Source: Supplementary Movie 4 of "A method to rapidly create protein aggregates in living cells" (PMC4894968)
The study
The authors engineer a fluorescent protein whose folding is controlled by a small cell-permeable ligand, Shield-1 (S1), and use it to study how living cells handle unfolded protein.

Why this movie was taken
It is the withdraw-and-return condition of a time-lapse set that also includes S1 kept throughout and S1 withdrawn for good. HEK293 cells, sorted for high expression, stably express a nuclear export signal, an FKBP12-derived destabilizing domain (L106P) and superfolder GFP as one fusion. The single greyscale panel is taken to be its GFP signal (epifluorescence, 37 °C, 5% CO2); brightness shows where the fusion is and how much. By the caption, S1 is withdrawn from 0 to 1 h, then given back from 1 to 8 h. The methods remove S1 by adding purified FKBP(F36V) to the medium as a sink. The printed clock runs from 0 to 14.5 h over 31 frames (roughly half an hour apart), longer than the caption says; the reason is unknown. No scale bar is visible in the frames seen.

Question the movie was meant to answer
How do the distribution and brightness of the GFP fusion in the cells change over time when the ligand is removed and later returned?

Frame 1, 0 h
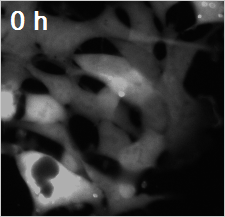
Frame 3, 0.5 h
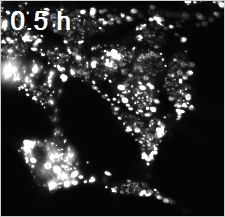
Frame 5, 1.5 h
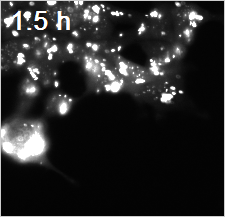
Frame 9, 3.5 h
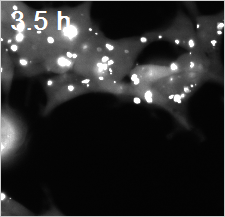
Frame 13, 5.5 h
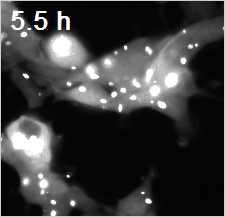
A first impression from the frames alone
The last fine foci sit in rounded, nucleus-sized zones, so they may be a separate nuclear set of aggregates. Seen: in frames 6-8 the surviving tiny foci are not scattered through the cell. In the triangular cell they group in a central patch, and in its neighbour they lie in a rounded, slightly dimmer zone. The large clipped aggregates lie around these zones. By frame 9 almost all the fine foci have faded while the large aggregates remain. Inference: these zones could be nuclei, where incompletely exported fusion formed small foci that cannot join cytoplasmic deposits and that disperse once ligand returns. This would partly separate loss by dissolution from loss by joining larger deposits, which the notes could not do. The same cells regain haze early, which fits local release. A plain cytoplasmic remnant lying over the nucleus is the main alternative.

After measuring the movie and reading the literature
Last fine aggregate dots may be inside nuclei
In two neighbouring cells, an hour or so after the stabilising drug is given back, the last tiny protein specks sit in round central patches that may be the nuclei, but no nuclear stain or depth information in this movie tests that.

The decisive tests, a nuclear marker, optical sections and following single dots, cannot be run on this movie. It is a single widefield channel at half-hour steps. What follows is a pattern in two cells and an argument about its cause.

Cells make a fluorescent protein that clumps when Shield-1 is removed; after an hour the ligand is returned. The reader saw the last tiny dots grouped in rounded zones of two neighbouring cells. At 2 and 2.5 h this is seen in 2 of 2 cells: 6 vs 0 and 5 vs 1 dots inside versus around the zone in one, 4 vs 2 and 5 vs 1 in the other. By 3 h the first has 3 vs 3. The zones were hand-drawn after seeing the dots. The claimed dimness fails: one zone matches its surround and the other is brighter. Across the whole field the dots are not clustered at these frames and lie no farther from large aggregates than chance.

The dots then fade. A detector nearly silent in the ligand-kept control gives 71, 30, 13, 12, 9, 4 from 1 to 3.5 h, against 67, 63, 53, 34, 15, 13 without ligand return. Per cell area, on a raw-contrast count, the difference lasts only from 1.5 to 2.5 h and is gone by 3 h; bright blobs drop faster too. With one field per arm, this suggests but does not show dissolving rather than merging.

A nuclear origin is plausible. The authors call the fusion uniform with ligand and draw it in the nucleus. After 60 min without ligand, their stained cells show small foci over about two of three nuclear outlines, and the one nucleus in the main electron micrograph holds small dark bodies of unstated identity. Their nucleus-targeted version keeps small foci for hours. Against it, the stained cells at 150 and 300 min show no evident nuclear foci, and cytoplasm above a nucleus would look the same here. I put nuclear location at about 0.55 for these patches.

The withdrawn-only movie has similar patches, with clustering at three of six frames tested. No second withdraw-and-return movie was available.

The source paper already reports that nucleus-targeted aggregates stay small while cytosolic ones become large, and its cycloheximide panel argues that the returning haze is not mainly new protein. What might be new is that the export-tagged version also has a nuclear set which ligand return removes. Two searches and one opened follow-up paper did not show that reported. It is a modest case of a known kind. Confocal sections with a nuclear stain every few minutes from 1 to 4 h would decide it.

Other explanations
(1) Cytoplasmic remnants above or below the nucleus, about 0.33. For: widefield image; Fig. 2c does not say whether it is a single plane; later Fig. 2c time points show no evident nuclear foci. Against: small bodies lie inside a nuclear section in the TEM, if they are AgDD. (2) Chance or cell overlap, about 0.12. For: field-wide clustering p=0.31 and 0.96 in frames 6-7; the two cells overlap; zones were hand-drawn. Against: 6 vs 0 and 5 vs 1 in the neighbour. For the fading: (3) merging into large deposits. For: foci fall without ligand too, to about the same density by frames 8-9, and distance to large aggregates is no greater than random. Against: faster loss with ligand at frames 5-7. (4) Haze hiding foci: small for strong foci between frames 6 and 9 (0.73 to 0.64), untested in frames 4-5 and large for weak foci. (5) Focus change or cells leaving the field: not excluded, since the field drifts and cells move; bleaching is unlikely because haze rises.

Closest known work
PMC4894968 (opened, source), the nearest: NLS version keeps small nuclear foci unlike the cytosolic version, and ligand return restores diffuse signal. What would be left as new is only that the NES version also has nuclear foci and that ligand return removes them; neither is shown by this movie. PMC11398357 (opened, keyword passages): same agDD system, ligand-kept signal called diffuse cytoplasmic, proteasome-dependent loss and perinuclear residue after washout; no nuclear foci or ligand return in the passages read. PMC11372896 (search opening only, not opened): misfolded nuclear protein goes to an intranuclear compartment separate from the cytoplasmic one, the general idea in another system. Only two searches were made.

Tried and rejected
A difference-of-Gaussians detector found 93-218 'foci' per frame in the ligand-kept control and was dropped; the blob-curvature detector finds 0-2 there at its strict threshold. Field-wide clustering and distance to large aggregates did not support the claim at frames 6-7. The 'slightly dimmer zone' failed measurement. My first reading that ligand return speeds loss of fine foci throughout was narrowed: per cell area it holds only at frames 5-7. Single foci were not tracked and scale was not calibrated (the figures' scale bars for the NES and NLS movies differ), so 'nucleus-sized' is unproved: ellipses 18-28 px across, singly segmented NLS nuclei roughly 23-40 x 16-27 px.

